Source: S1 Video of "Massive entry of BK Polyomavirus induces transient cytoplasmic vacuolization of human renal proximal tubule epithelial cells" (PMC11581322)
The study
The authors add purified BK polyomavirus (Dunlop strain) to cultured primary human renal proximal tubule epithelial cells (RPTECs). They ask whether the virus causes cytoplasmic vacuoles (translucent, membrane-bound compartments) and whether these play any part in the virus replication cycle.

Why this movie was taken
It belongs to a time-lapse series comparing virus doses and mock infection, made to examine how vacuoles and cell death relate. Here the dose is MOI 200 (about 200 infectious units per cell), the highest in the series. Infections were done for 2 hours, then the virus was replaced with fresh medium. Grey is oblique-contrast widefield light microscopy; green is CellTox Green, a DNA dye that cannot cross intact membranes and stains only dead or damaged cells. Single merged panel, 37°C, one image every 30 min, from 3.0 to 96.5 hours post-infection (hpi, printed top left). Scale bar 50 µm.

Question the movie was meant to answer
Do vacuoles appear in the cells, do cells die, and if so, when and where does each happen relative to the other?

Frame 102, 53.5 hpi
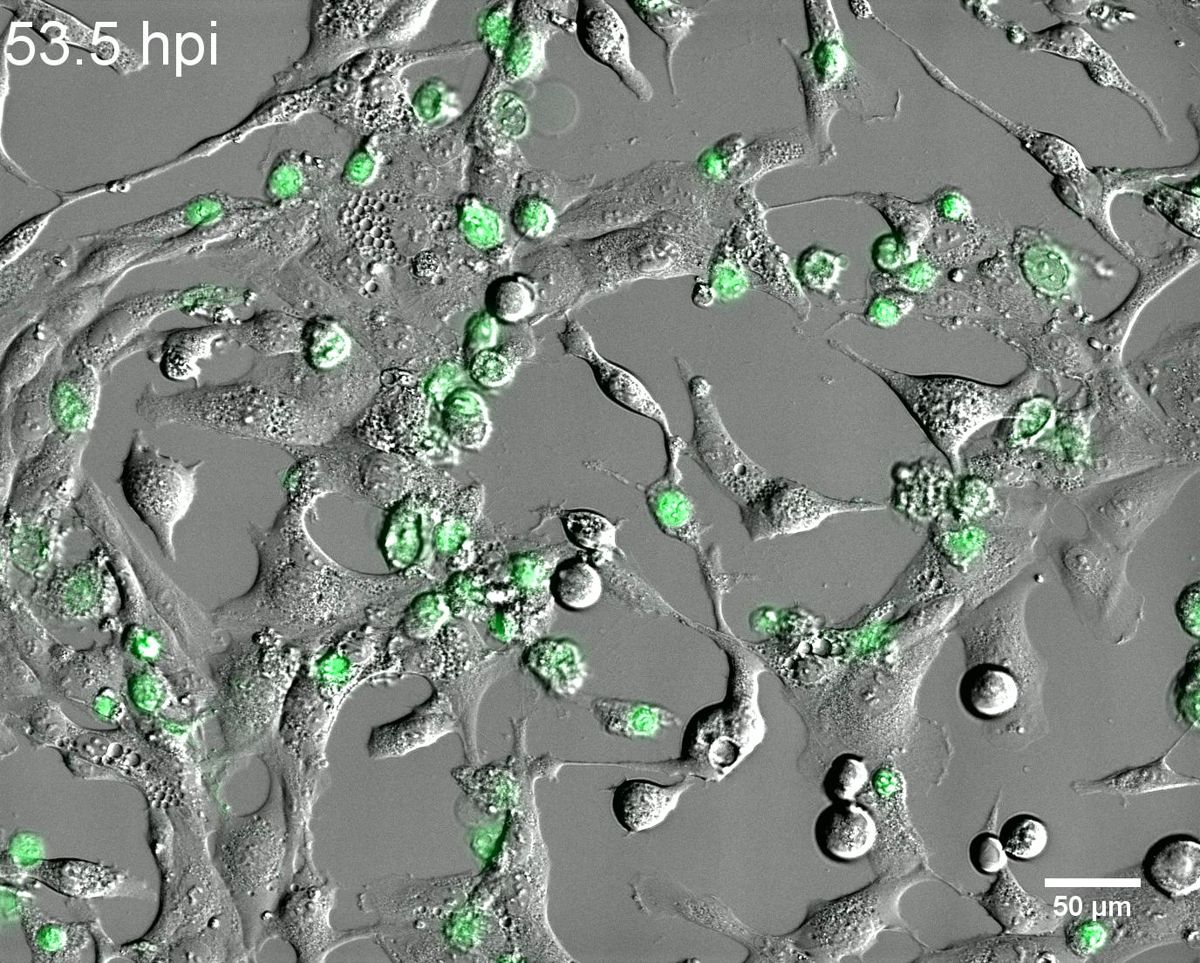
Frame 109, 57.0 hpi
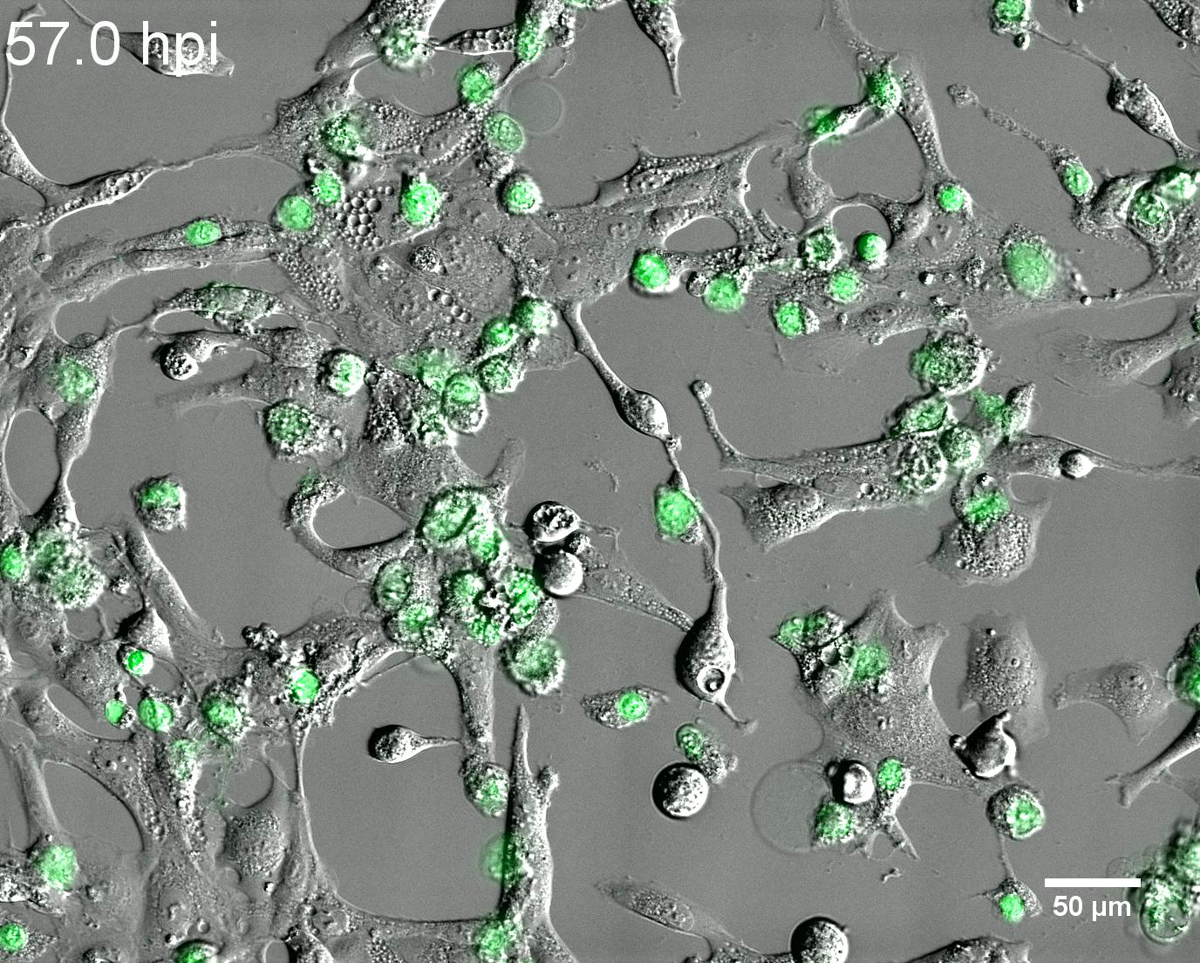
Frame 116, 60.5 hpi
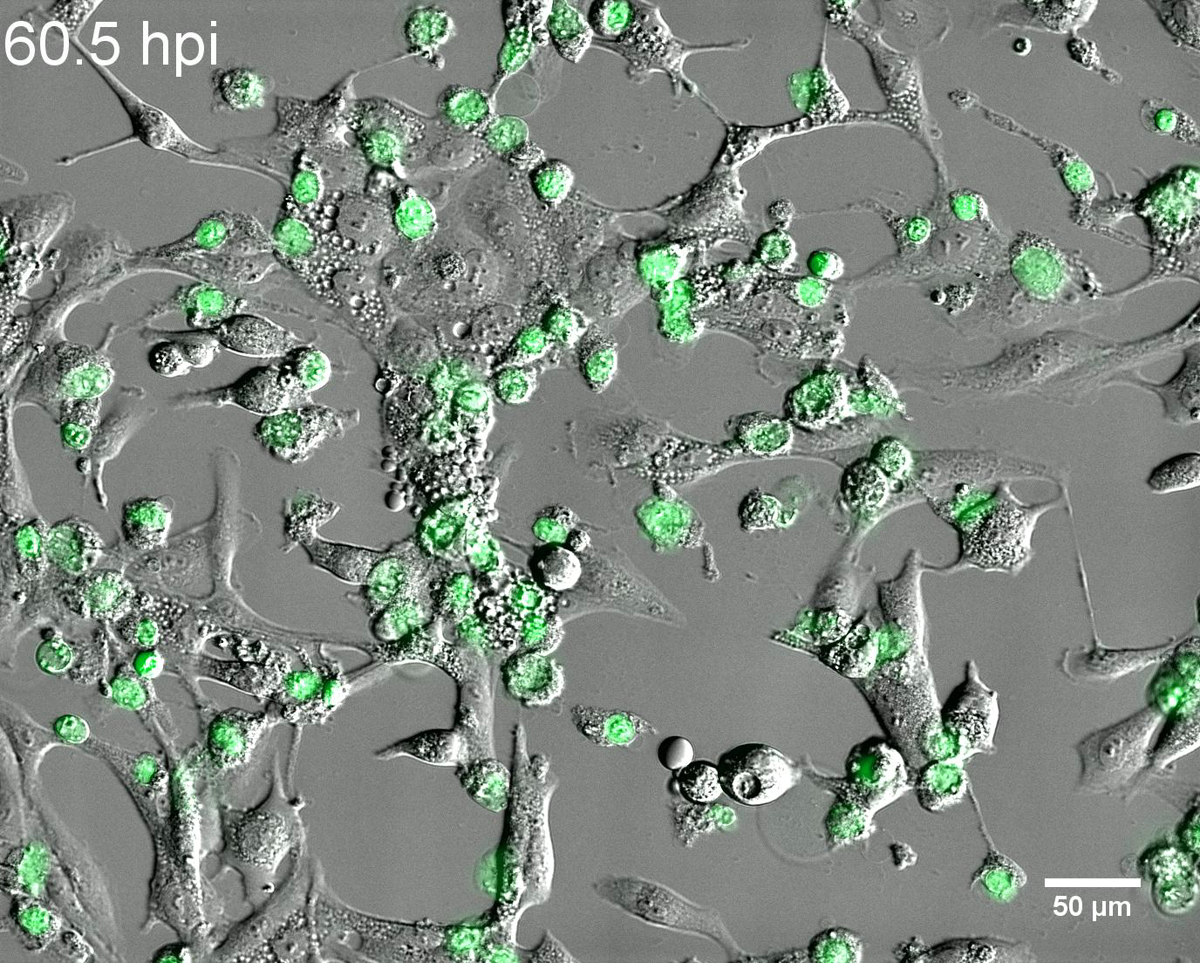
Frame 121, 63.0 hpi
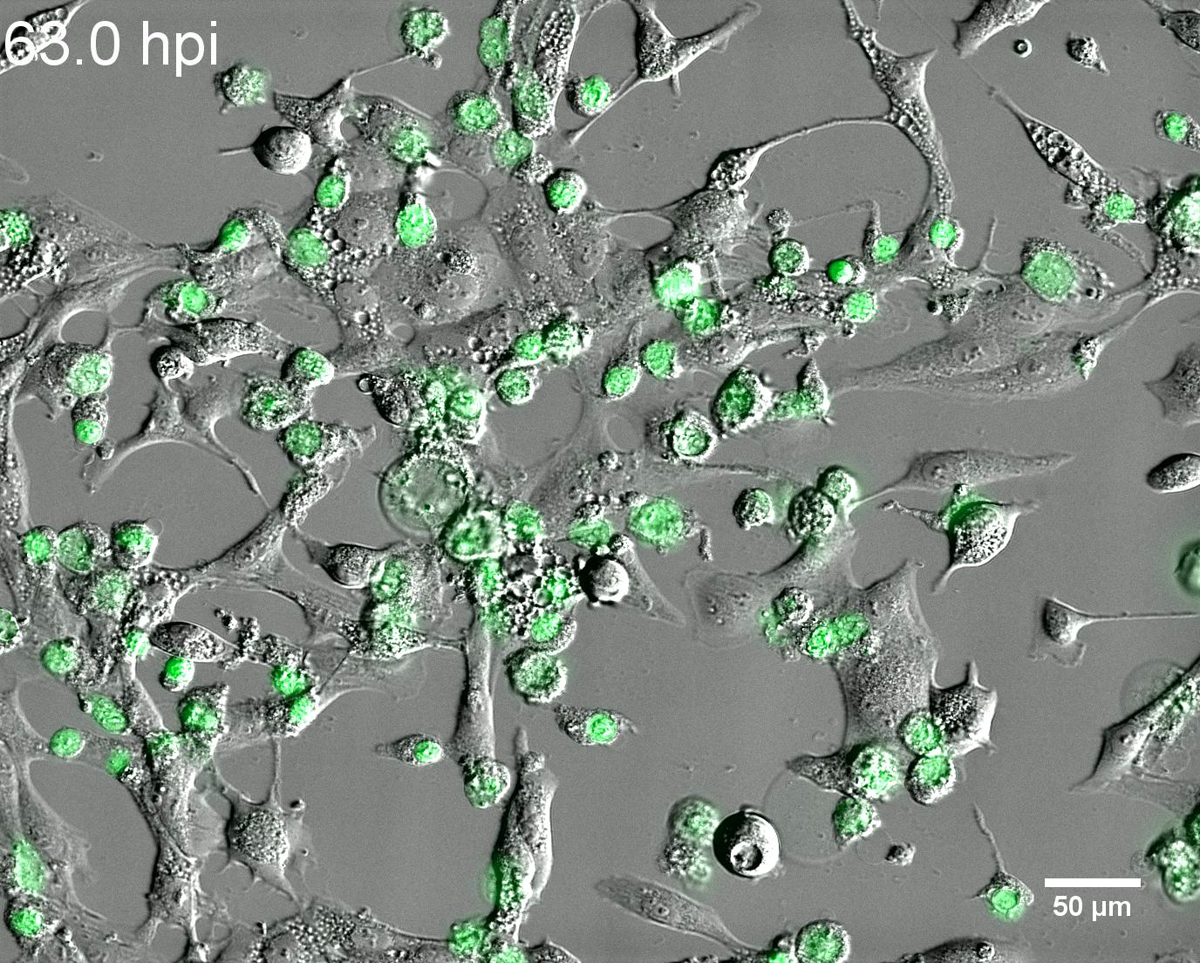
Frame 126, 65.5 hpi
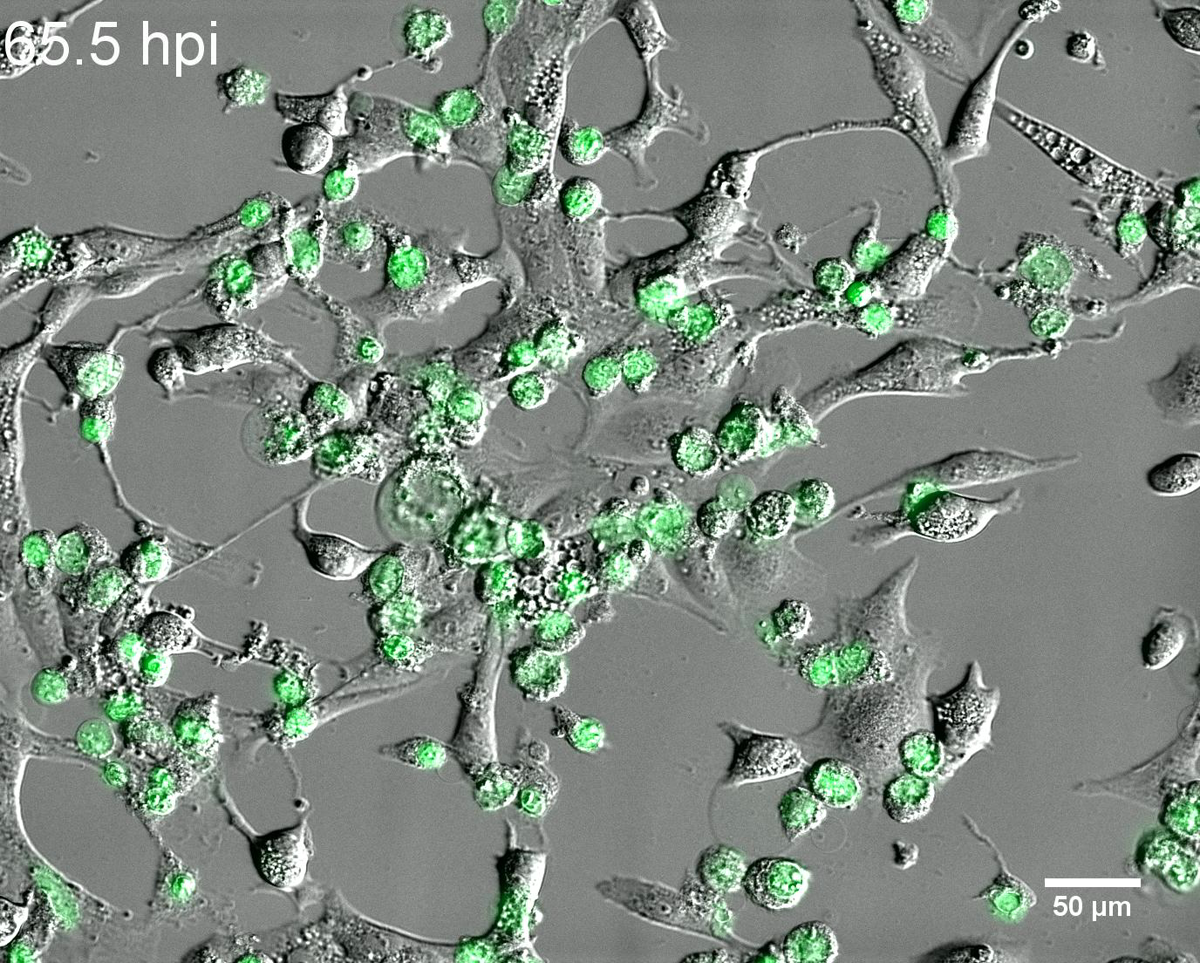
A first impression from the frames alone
Heavily vacuolated late cells are among the longest survivors. Frames: the honeycomb cell appears to keep its vacuoles and exclude CellTox Green from about 53.5 hpi to the end, rounding only late. The vacuole-packed teardrop cell, seen from 82 hpi, crawls, releases a tether and becomes a bipolar spindle with apparently fewer vacuoles. Many neighbours without large vacuoles die meanwhile. Inference: late vacuolation may simply accumulate in survivors, or may accompany a tolerant state, for instance cells sequestering re-entering virus. Crowding makes the identity of the honeycomb cell over 40 h uncertain.

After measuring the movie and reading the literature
Vacuole-filled kidney cells: no proven survival advantage
The vacuole-packed kidney cell that seemed to outlive its neighbours is at least two different cells, the first of which died; some vacuole-filled cells do last to the end of the movie, but small comparisons show no proven survival advantage.

First, what is missing. The claim that vacuolated cells outlive others needs cell identity, a time-matched comparison by tracked nucleus, and infection-stage staining of the same cells. Identity was checked and failed. The comparison could be run only crudely, with results that disagree in direction. The staining cannot be run.

The 'honeycomb cell' is at least two cells. The first is packed with vacuoles around a flat nucleus until 63.0 hpi. Thirty minutes later those vacuoles are gone and the shrunken nucleus stains, with green excess stepping from 3 to 43 and then about 75. The later one enters from the top edge at about 61-62.5 hpi. It does stay vacuolated and at background green to 96.5 hpi, though it rounds up, and a rounded unstained cell is not surely alive.

The teardrop is real: it fills with vacuoles from about 81-83 hpi, loses a tether and ends as an unstained spindle with fewer visible vacuoles, but only about 15 h are seen. A third cell is packed at 78-85 hpi, nearly clear by 91 hpi and flat and unstained at the end: one clear case of vacuoles reversing in a survivor.

In all, 3 of 6 hand-chosen vacuolated cells in this movie reached the end unstained. That speaks for the first reader's glimpse, but flat cells and spindles without large vacuoles also remain. In the MOI 10 movie, by eye and unblinded, 7 of 11 vacuolated and 5 of 12 non-vacuolated cells ended unstained (p 0.41). A patch test over 4 h leans the other way: 8/130 vacuole-textured against 9/592 smooth patches turned green at MOI 10 (nominal p 0.005), and 2/55 against 10/429 at MOI 200 (p 0.64). Patches are not independent cells and drifting corpses confound them, so I claim neither protection nor harm.

The source paper already describes late vacuoles as transient, beside lysed cells, with some vacuolated cells dying. At MOI 1, 57% of vacuolated cells express LTag and 29% Vp1, and antibody that suppresses late vacuoles leaves death and release unchanged. My inference, untested, is survivor bias: a cell must be intact to be seen vacuolated late. SV40 work argues for the opposite link.

Beyond the paper, only the fates of a few cells are added. The finding is a fair glimpse with a mistaken identity and an unsupported interpretation.

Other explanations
1. Vacuolated cells are at an earlier infection stage and so die later (delay; vacuoles only a marker). For: Fig 10B, LTag 57%, Vp1 29%; by-eye S2 leaning. Against: MOI 200 should leave few unexposed cells; patch test leans the other way. Untested here. About 35%, compatible with the best explanation.
2. A tolerant state that sequesters re-entering virus. For: H2, teardrop and left honeycomb cell unstained to the end. Against: H1 dies vacuolated; by-eye p 0.41; patch test opposite; antibody result at 72 hpi, MOI 1 (Fig 10C-D). About 6%.
3. Vacuolated cells die more, as argued for SV40. For: H1; S2 patch test OR 4.2, nominal p 0.005; SV40 papers. Against: patches are not independent and vacuolated cells lie beside corpses that can drift over them; S1 patch test p 0.64; by-eye S2 leans the other way; Fig 10D. About 15%.
4. Unstained is not alive: rounded H2 after about 90 hpi may be dying (about 35% for that cell); V5 degenerates with little green of its own. Unlikely for the motile teardrop.
5. Display or focus artefact: rejected for H1, whose stain steps from 3 to 43 in one frame.

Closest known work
Nearest: PMC11581322, the source paper (opened in part). Same: transient late vacuoles next to lysed cells, some vacuolated cells dying, little effect of vacuoles on death. Left as new: only the frame-by-frame fates of a few cells, which illustrate what it states.
PMC7650553 (opened, passages): SV40 in CV-1 cells; Ras-Rac1-MKK4-JNK signalling supports vacuolization, lysis and release. Opposite direction, other virus and cell.
PMC4807364 (opened, passages): SV40 VP1-GM1 binding triggers vacuoles, transient with pentamers, lasting days with virus or pseudovirus; discusses a possible link to death. No survivor analysis.
PMC9027570 (not opened, abstract opening): ER stress and tubular vacuolation in BK nephropathy.
PMC10269497 (not opened, abstract opening): single-cell microscopy of BK polyomavirus infection.

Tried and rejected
Template tracking of 20 S1 cells and 34 S2 cells: many tracks slipped to neighbours or empty ground; S2 fates are my unblinded reading of the recognisable ones (23 of 34). An S1 cohort from 60 hpi could not be inspected. First patch test gave no output; the smaller rerun is a check, kept but weak: 37-63% of patches survived the back-tracking check, patches within a cell repeat, start frames pool the same cells, and moving corpses or granular dying cells can mimic staining of a vacuolated cell. Checks returned no pictures. Frame checks: gray mean steady at 126-127.

